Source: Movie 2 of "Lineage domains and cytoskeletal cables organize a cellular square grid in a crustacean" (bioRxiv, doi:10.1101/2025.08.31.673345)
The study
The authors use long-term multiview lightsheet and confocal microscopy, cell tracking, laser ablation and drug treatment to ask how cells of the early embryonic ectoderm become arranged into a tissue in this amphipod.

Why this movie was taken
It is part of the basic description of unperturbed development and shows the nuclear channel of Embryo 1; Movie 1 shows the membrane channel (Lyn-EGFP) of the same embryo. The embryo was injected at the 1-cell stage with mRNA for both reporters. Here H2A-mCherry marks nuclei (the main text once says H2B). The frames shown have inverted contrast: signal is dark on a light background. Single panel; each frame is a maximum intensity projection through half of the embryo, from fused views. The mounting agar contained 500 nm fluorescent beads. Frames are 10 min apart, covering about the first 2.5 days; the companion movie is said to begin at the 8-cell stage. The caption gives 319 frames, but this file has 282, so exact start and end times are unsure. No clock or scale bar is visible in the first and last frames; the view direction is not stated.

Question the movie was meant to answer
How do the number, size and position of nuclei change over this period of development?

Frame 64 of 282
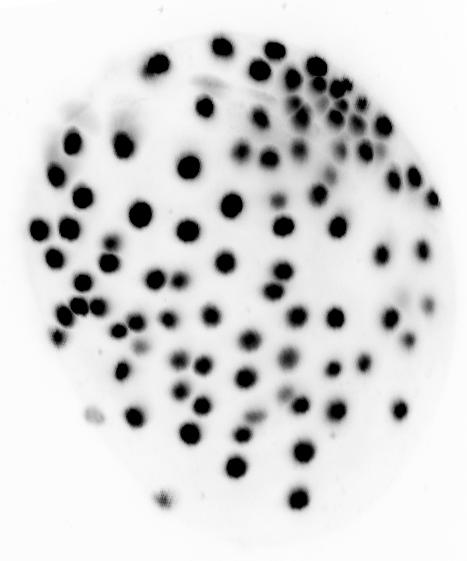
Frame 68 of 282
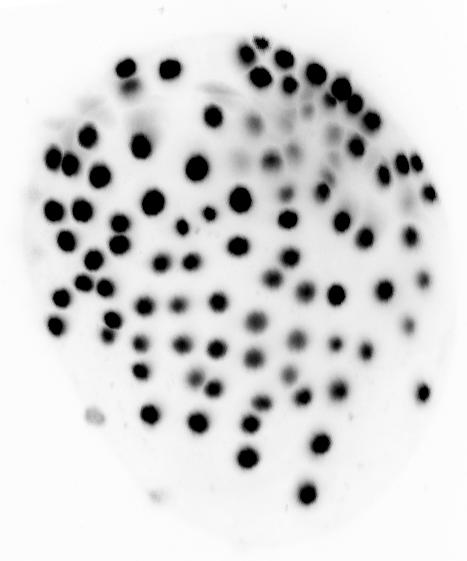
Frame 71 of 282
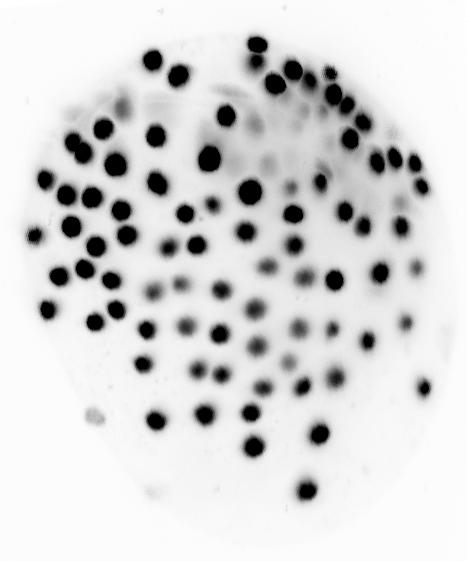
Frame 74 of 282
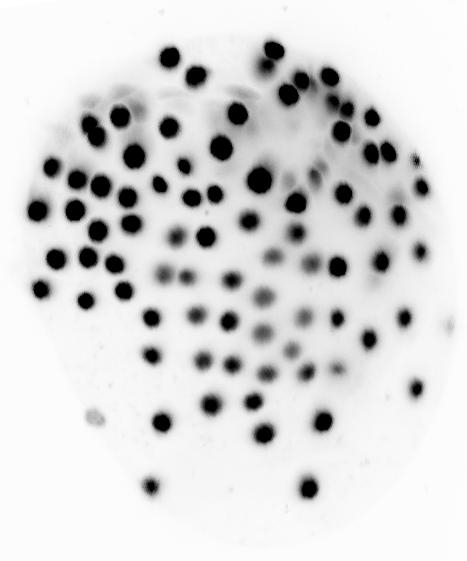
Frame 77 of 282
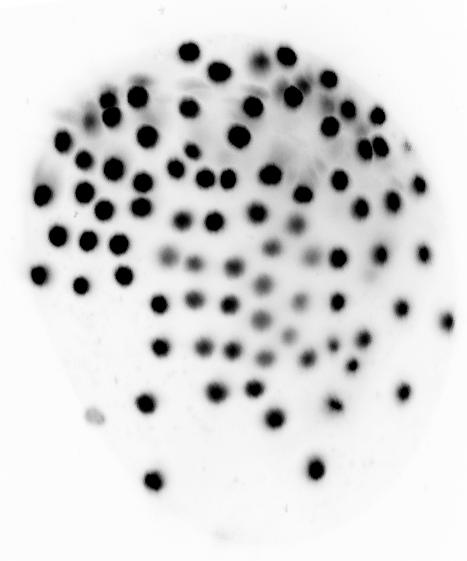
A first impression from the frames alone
Four neighbouring large cells divide one at a time, about an hour apart, in an order running toward the site. Seen: after a long shared interphase, the four nuclei enter mitosis near frames 65-67, 71-72, 77-79 and 84-86. The two farther from the internalization site and upper pole go first and the two nearer go last. The intervals are fairly regular and surrounding cells do not follow the same order. Inference: this could be a lineage clock, graded yolk or cell size, or a signal spreading toward the site. It could also link delayed mitosis to covering the site, since a rounding cell cannot spread well. Four cells could show such an order by chance.

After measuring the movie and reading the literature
Cousin cells divide singly, ordinary loss of synchrony
In a shrimp-like embryo, four cells born together from one grandmother later divide one at a time about an hour apart, but sister pairs elsewhere in the sheet also fall out of step and show no rule about which sister, nearer to or farther from the ingression site, goes first.

What could not be tested comes first. One embryo was available; the membrane movie could not be aligned to this view and the mirror clone was not found. Whether the order is reproducible is therefore unknown.

The timing is real. Four of four nuclei enter metaphase singly, at frames 66, 72, 78 and 84, about an hour apart; an unguided detector agrees within two frames. All four form one clone. A nucleus divides at frames 21-22, its daughters divide together at 34-35, and the four granddaughters are the same age. Unequal birth times are excluded. Their next interphase lasts about 5.2, 6.2, 7.2 and 8.2 hours, with a 12-frame gap between sisters in both pairs.

The spatial reading does not hold. The two farther cells do precede the two nearer, but B divides after A though farther away, and D after C though farther away. The sequence runs up the image instead, and half of all possible orders of these four points would be monotone along some direction.

Controls decide the matter further. I followed two other sister pairs by eye and track through the crowded division round. R and S, born at 34-35, divide near 51 and 57; P and Q, born at 32-33, divide at 80 and 86. So four of four timed pairs have fallen out of step, contrary to the idea that this group is unusual. In both control pairs the sister nearer the site divides first; overall the nearer sister is later in two of four pairs, as chance would give. P and Q also have cycles as long as the slowest of the four, so long interphase is not special either. The gaps in the clone (12 frames) are twice those of the controls (6), but four pairs are too few to interpret this.

I conclude that this is ordinary loss of synchrony as cycles lengthen. The cause is untested: nuclear area ranks with division order at one frame but not over longer windows. A very short-range delay beside the site, or a fixed programme of this clone, is not excluded.

The source paper tracked Embryo 1 and counts later divisions, but the passages, tables and figures I examined (1, 2, 3, S1, S2, S3) do not report this timing. The nearest opened paper, PMC3878990, reports a lineage-linked delay of the germ-line cell at the fourth division. What is left is one clone's hour-scale timetable. The authors' public lineage tracks for Embryos 1 and 2 could show at once whether it repeats.

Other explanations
1. Signal or position near the site delays mitosis (about 5%). For: nearer sister late in 2 of 2 pairs of this clone; near pair last. Against: nearer sister is first in both control pairs, so 2 of 4 overall; distance order broken within both halves of the series; C divides only 29 px from the site. The controls lie farther from the site, so a very short-range effect is not excluded.
2. Fixed clone-specific programme (a reproducible lineage clock, about 10%). For: equal sister gaps of 12 frames. Against: untested for repeat in any other embryo or the mirror side.
3. Size or yolk sets cycle length (possible mechanism, not scored separately). For: nuclear areas at frame 60 are 439, 440, 455, 472 in division order. Against: differences are within noise; means over frames 50-62 (439, 412, 441, 432) and 38-44 (330, 256, 280, 265) do not rank so; integrated signal at frame 38 does not either.
4. Unequal birth times: excluded, 4 of 4 born at frame 35±1.
5. Tracking, splice or projection artefact: unlikely; motion is continuous and detector and eye agree.

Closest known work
Nearest opened: PMC3878990. Parhyale: first three divisions synchronous, fourth asynchronous, g dividing 8-37 min after the other micromeres; delay lost when the RNA-containing body is removed. Same: lineage-linked division delay in this species. Differs: germ line, 8-cell stage, minutes. What is left as new: hour-scale sister gaps in one surface clone just before gastrulation closes, in one embryo.
PMC5929908 (opened): Parhyale limb, cycles 7.1-8.5 h centrally versus 8.5-16.4 h peripherally, and medial-to-lateral mitotic waves in the grid. Same: tracked, spatially varied cycle lengths. Differs: days later.
PMC3572164 (opened): knockdown delays one 4-cell blastomere about 30 min; perturbation.
PMC3930293 (opened): cladoceran; delayed germ and endoderm cells, later cycles starting clone by clone with timing that varies between embryos.
PMC5319837 (abstract only): asynchronous divisions in ascidian cleavage.
The original Parhyale lineage and gastrulation papers were not returned by the searches and may hold this timing.

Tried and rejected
Went against a positional reading: control pairs P/Q and R/S have the nearer sister first; the distance order is broken. Failed methods: first tracking swapped cells; whole-field pair detectors found only 17 and 7 events; automatic sister pairing found none, although known pairs exist, so its blank result counts for nothing. Control pair U/V (born 32-33) had not divided by frame 57 by eye, or by frame 75 on its tracks, so its gap is unmeasured. Daughters' next divisions could not be timed (tracks converged). Movie 1 registration gave no clear peak with or without mirroring.

